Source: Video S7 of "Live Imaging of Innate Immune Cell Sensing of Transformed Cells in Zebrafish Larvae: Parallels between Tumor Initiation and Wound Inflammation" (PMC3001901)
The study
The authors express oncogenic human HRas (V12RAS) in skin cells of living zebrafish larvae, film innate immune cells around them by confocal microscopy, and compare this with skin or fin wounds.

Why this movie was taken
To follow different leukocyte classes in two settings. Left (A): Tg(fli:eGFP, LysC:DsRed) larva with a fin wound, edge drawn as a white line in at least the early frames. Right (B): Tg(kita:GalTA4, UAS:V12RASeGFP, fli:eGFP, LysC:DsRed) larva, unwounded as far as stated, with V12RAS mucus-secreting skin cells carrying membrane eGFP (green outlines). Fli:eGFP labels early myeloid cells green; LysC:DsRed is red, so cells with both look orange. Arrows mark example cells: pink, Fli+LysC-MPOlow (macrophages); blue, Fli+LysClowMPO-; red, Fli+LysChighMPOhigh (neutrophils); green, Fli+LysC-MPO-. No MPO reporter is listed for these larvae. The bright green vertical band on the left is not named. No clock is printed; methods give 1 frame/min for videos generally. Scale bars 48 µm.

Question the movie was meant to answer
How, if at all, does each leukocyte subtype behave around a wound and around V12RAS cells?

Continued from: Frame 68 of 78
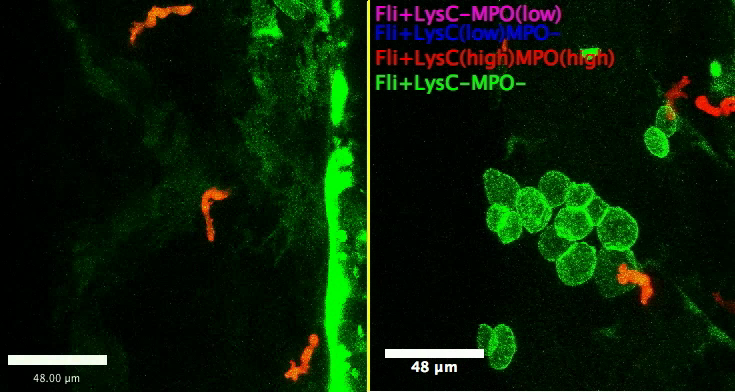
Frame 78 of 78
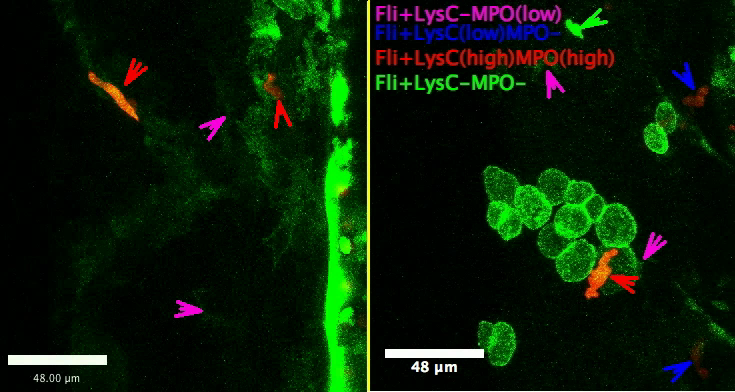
A neutrophil now stays with the main V12RAS cluster, its longest clear contact there. The Fli-rich cell crosses the nearest RAS cell to its border with a neighbour by frame 70, bunches and extends lobes along that junction until frame 76, then slides along another border on the far side. This looks like crawling inspection between cells, with no visible engulfment or damage. One macrophage leaves the cluster's border and drifts off as a thin, stretched cell, while another, marked and barely visible, remains at the edge.

At the outlying pair, LysC signal over the upper cell fades, and the cell that had crossed it stands clear beyond. The authors mark it LysC-low, so at least some repeat visits to this pair were by that class rather than by neutrophils. The pair's one-frame fragmentation at frame 71 reverses, again fitting scan-time motion.

In the wounded fin, a neutrophil reaches the wound edge: it crawls about 40 µm to the drawn margin by frame 72, then stays within about 5 µm of it, sliding along and flattening against it until the end. Its lingering suggests local retention, perhaps by a lasting wound cue or by the edge itself. Another moves about 40 µm toward the bright band and fades, probably going deeper, and a third leaves view. Opposing traffic thus persists: wound neutrophils shuttle, with pauses at the margin, while RAS-cell visits are mostly brief and repeated.

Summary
Innate immune cells patrol tissue by extending and retracting lobes, and signals from damaged or altered skin can bias their paths. Assuming one frame per minute, the movie spans about 77 minutes.

In the wounded fin, two neutrophils and a Fli-only cell moved woundward in a loose file (frames 5-6), one neutrophil having just come out of the bright band. Neutrophils met near the edge, briefly forming a chain (frames 9-12), then dispersed by frame 15. A LysC-low cell followed the margin and left view with a Fli-only cell around frame 12. Neutrophils then shuttled to and fro, so frame 21's apparent retreat did not hold; one reached the margin at frame 72 and stayed. Fin macrophages crept slowly, some toward the edge and one away.

Around V12RAS cells, two neutrophils touched the main cluster at the start but vanished by frame 9. Fli-only cells briefly overlapped the outlying pair (frames 3-6), and Fli-poor LysC-positive cells, at least some of them LysC-low, revisited it repeatedly until near the end. A Fli-rich neutrophil reached the main cluster by frame 68 and stayed to frame 78. Macrophages crept along the cluster's border. The RAS cells remained intact, with cluster and pair keeping nearly constant projected area; brief fragmented outlines (frames 36 and 71) reversed and probably reflected scan-time motion.

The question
The movie answers this partly. At the wound, neutrophils were the fastest and most active class: they travelled woundward (frames 5-7, 23-27, 64-72), paused near the margin (frames 1-19, 34-39, 72-78) and often reversed. The LysC-low cell hugged the margin (frames 4-10), the Fli-only cell approached and then left (frames 3-12), and macrophages crept at about 2-3 µm/min (frames 37-53).

Around V12RAS cells, neutrophils contacted the main cluster for several minutes at a time (frames 1-8, 68-78). LysC-low and Fli-only cells visited mainly the outlying pair (frames 3-21, with LysC-low or similar cells returning later), and macrophages moved along the cluster border (frames 31-48, 60-70). All classes thus came near RAS cells, without visible killing. Specific recruitment is unproven here: there is one larva per setting, no normal-skin control and no MPO reporter. The study's companion movie with eGFP alone in these skin cells usually shows none or one LysC-positive cell at a time, against one to four around V12RAS cells, which supports attraction to RAS skin but not for each class separately.

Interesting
1. Wound neutrophils gathered and then dispersed (frames 9-15). This could be short-lived swarming driven by relayed LTB4, which operates in zebrafish wounds (PMC7372224), or a shared path. The regrouping is clear; its cause is a guess. Blocking LTB4 receptors and comparing neutrophil encounters with those expected from independent tracks would test it.

2. A neutrophil lingered at the junction between RAS cells, then slid along another border (frames 70-78). Junctions may offer grip, or local cues that support inspection. Confidence is moderate because the projection hides depth. Higher-resolution 3D imaging, with eGFP-only mucus-secreting cells as a control, could show whether this is contact and whether it depends on RAS.

3. Round LysC-positive bodies appeared along the bright band for single frames (3, 14, 47, 56, 60 and 66, and dimly at 54). This suggests leukocytes passing rapidly through a vessel, perhaps one cell caught repeatedly during a scan. Confidence is fairly high for rapid transit and low for exit into tissue, since slow cells beside the band may crawl outside it. Fast single-plane imaging with a blood-plasma dye, plus photoconverted circulating cells, would test both.

